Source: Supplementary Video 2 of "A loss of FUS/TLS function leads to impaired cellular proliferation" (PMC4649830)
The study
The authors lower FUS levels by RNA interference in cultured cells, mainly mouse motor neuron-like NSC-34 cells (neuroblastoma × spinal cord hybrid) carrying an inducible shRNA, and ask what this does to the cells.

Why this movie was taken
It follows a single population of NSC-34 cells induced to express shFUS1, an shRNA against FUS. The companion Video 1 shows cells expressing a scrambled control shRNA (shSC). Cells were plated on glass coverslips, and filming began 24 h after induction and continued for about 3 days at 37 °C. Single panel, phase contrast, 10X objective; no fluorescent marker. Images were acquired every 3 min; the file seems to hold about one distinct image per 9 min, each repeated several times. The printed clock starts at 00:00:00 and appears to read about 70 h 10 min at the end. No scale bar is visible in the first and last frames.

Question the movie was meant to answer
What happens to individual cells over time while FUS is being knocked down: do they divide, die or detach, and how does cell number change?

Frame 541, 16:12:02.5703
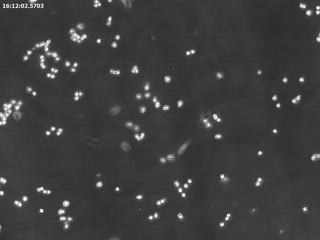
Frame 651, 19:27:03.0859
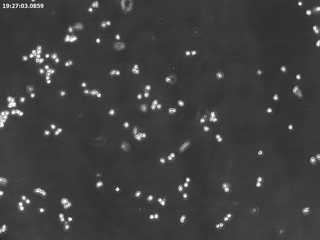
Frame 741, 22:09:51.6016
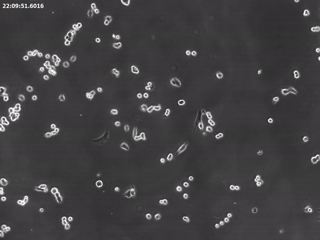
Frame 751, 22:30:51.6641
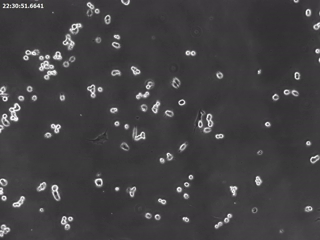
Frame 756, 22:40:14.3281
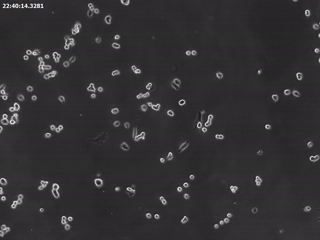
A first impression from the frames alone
An isolated sister pair born near 14:00 stays two cells for about 45 h, roughly 2.7 cycle lengths. Seen: a lone round cell becomes a dumbbell at about 13:24 and is a separated pair by 14:30. In the contact sheets the pair has almost no neighbours, so it can be followed by position. It lengthens, parts, converges and rejoins, but still looks like two cells at 59:31. Elsewhere in this film two sisters completed a cycle in about 16.7 h. Inference: these cells had divided under induction, then stopped cycling while staying alive and motile. This is cleaner evidence for arrest than a population count, because crowding, clump overlap and balanced death cannot explain it. A third body lies nearby from about 61 h and its origin is unresolved. FUS loss as the cause is not shown.

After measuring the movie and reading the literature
The "arrested" sister pair actually divided again
Two isolated sister cells said to have stopped dividing for 45 hours in fact both divided again (2 of 2), almost together, about 16.5 hours after birth; their daughters touch and look like single cells, which hid the divisions.

First, what could not be shown. None of the four granddaughters described below was followed unbroken to the end of the film, no control lineage covers the same hours, and one lineage cannot test whether FUS loss is the cause. No claim of arrest is made.

The lead was that an isolated sister pair, born near 14 h in a FUS-knockdown film, stayed two cells for about 45 h. The birth is real: a lone cell pinches in two at about 13:30-13:40. The quiet interval is not. The sisters press into one capsule, part into two single rings by frame 949, and then both divide (2 of 2): the lower at 29:52 and the upper at about 30:20, leaving two dumbbells. In every kept frame from 885 to 1041 (40 of 40) no third object lies within 32 pixels, and the same test does detect a third body in later frames. Cells from outside are therefore excluded. The cycle was about 16.3 and 16.7 h, like the 16.7 h the reader quoted for other cells. In the control film one isolated pair also divided in both sisters, about 17 h after birth if frame pacing is the same.

The likely source of the error is that these cells stick to their sisters, and a touching pair forms one oval phase ring. Four cells then look like two in widely spaced stills. The "third body" near 61 h leaves the left-hand compound body, and four cells are visible by eye at frames 2197-2293.

Whether those are the same four cells is less certain. The lower two are resolved until frame 1601. The upper body looks single for about 22 h. Its area favours two cells, exceeding 90% of single-cell values in 96 of 102 frames, but in 6 frames it is single-cell-sized, it is compact and bright at 1345, and it nearly doubles by 1801. Fusion, failed cytokinesis, or a loss followed by a later division remain possible, and all bodies merge at 1881-1961.

The source paper already holds the wider result. Figure 4 plots counts from this film: control-like growth on the first filmed day, about 1.15-fold on the second, then decline. Figure 2 shows FUS down to 0.2 by day 2. A lineage dividing at 13.5 and 30 h fits that. Slower growth without FUS is known in U-2 OS cells (PMC8403768). The lead as stated is a counting error and should be dropped.

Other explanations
1. True arrest of the first two sisters: refuted, 2 of 2 divided; under 2%.
2. Extra bodies are immigrants: refuted, 0 of 40 frames with a third object, with a working positive control; under 2%.
3. Upper daughters fused or failed cytokinesis after 1181 and the resulting cell divided about 1950-2057. For: one body throughout 1189-1717, single-cell-sized in 6 of 102 frames, compact and bright at 1345, and its area rises from about 33 to about 62 px by 1801-1841. Against: 96 of 102 frames are larger than 90% of single-cell values; area equals the lower pair's at 1681-1760; no compact rounding seen before the slow separation, though merging at 1881-1961 limits that. About 25%.
4. One upper daughter was lost and the survivor divided later: same evidence; no debris seen; about 8%.
5. Focus or display artefact: refocus about 669 and brightness step at 757 lie outside both divisions; under 2%.

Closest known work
PMC4649830 (source; passages and Figures 1-5 opened): same film and phenotype, near-normal growth on day 1-2 then fewer divisions. Differs: population counts only. What is left as new: only one lineage's division times, which fit those counts.
PMC8403768 (passages opened): FUS-null U-2 OS cells proliferate more slowly, with rescue by FUS; different cells, knockout, no lineage tracking in the passages read.
PMC6303304 (abstract only): cycle duration and sister correlation for hundreds of cells; same kind of measurement, unrelated to FUS.

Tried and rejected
My first draft took the control pair's birth as frame 153 (about 14-15 h interval); a closer look puts it at frames 57-65, so that figure is withdrawn.
First nearest-neighbour tracks of the lower two cells collapsed onto one object; replaced by one-to-one assignment.
Foreground area and object counts in both films: rejected, the control darkens and area falls to 2.3% in a crowded field.
Segmentation cannot count touching cells: it gives two objects while four cells are visible at 1021-1037, so four-cell statements are by eye.
Other isolated shFUS1 cells, (219,75) and near (290,220): cell number not readable, not used.

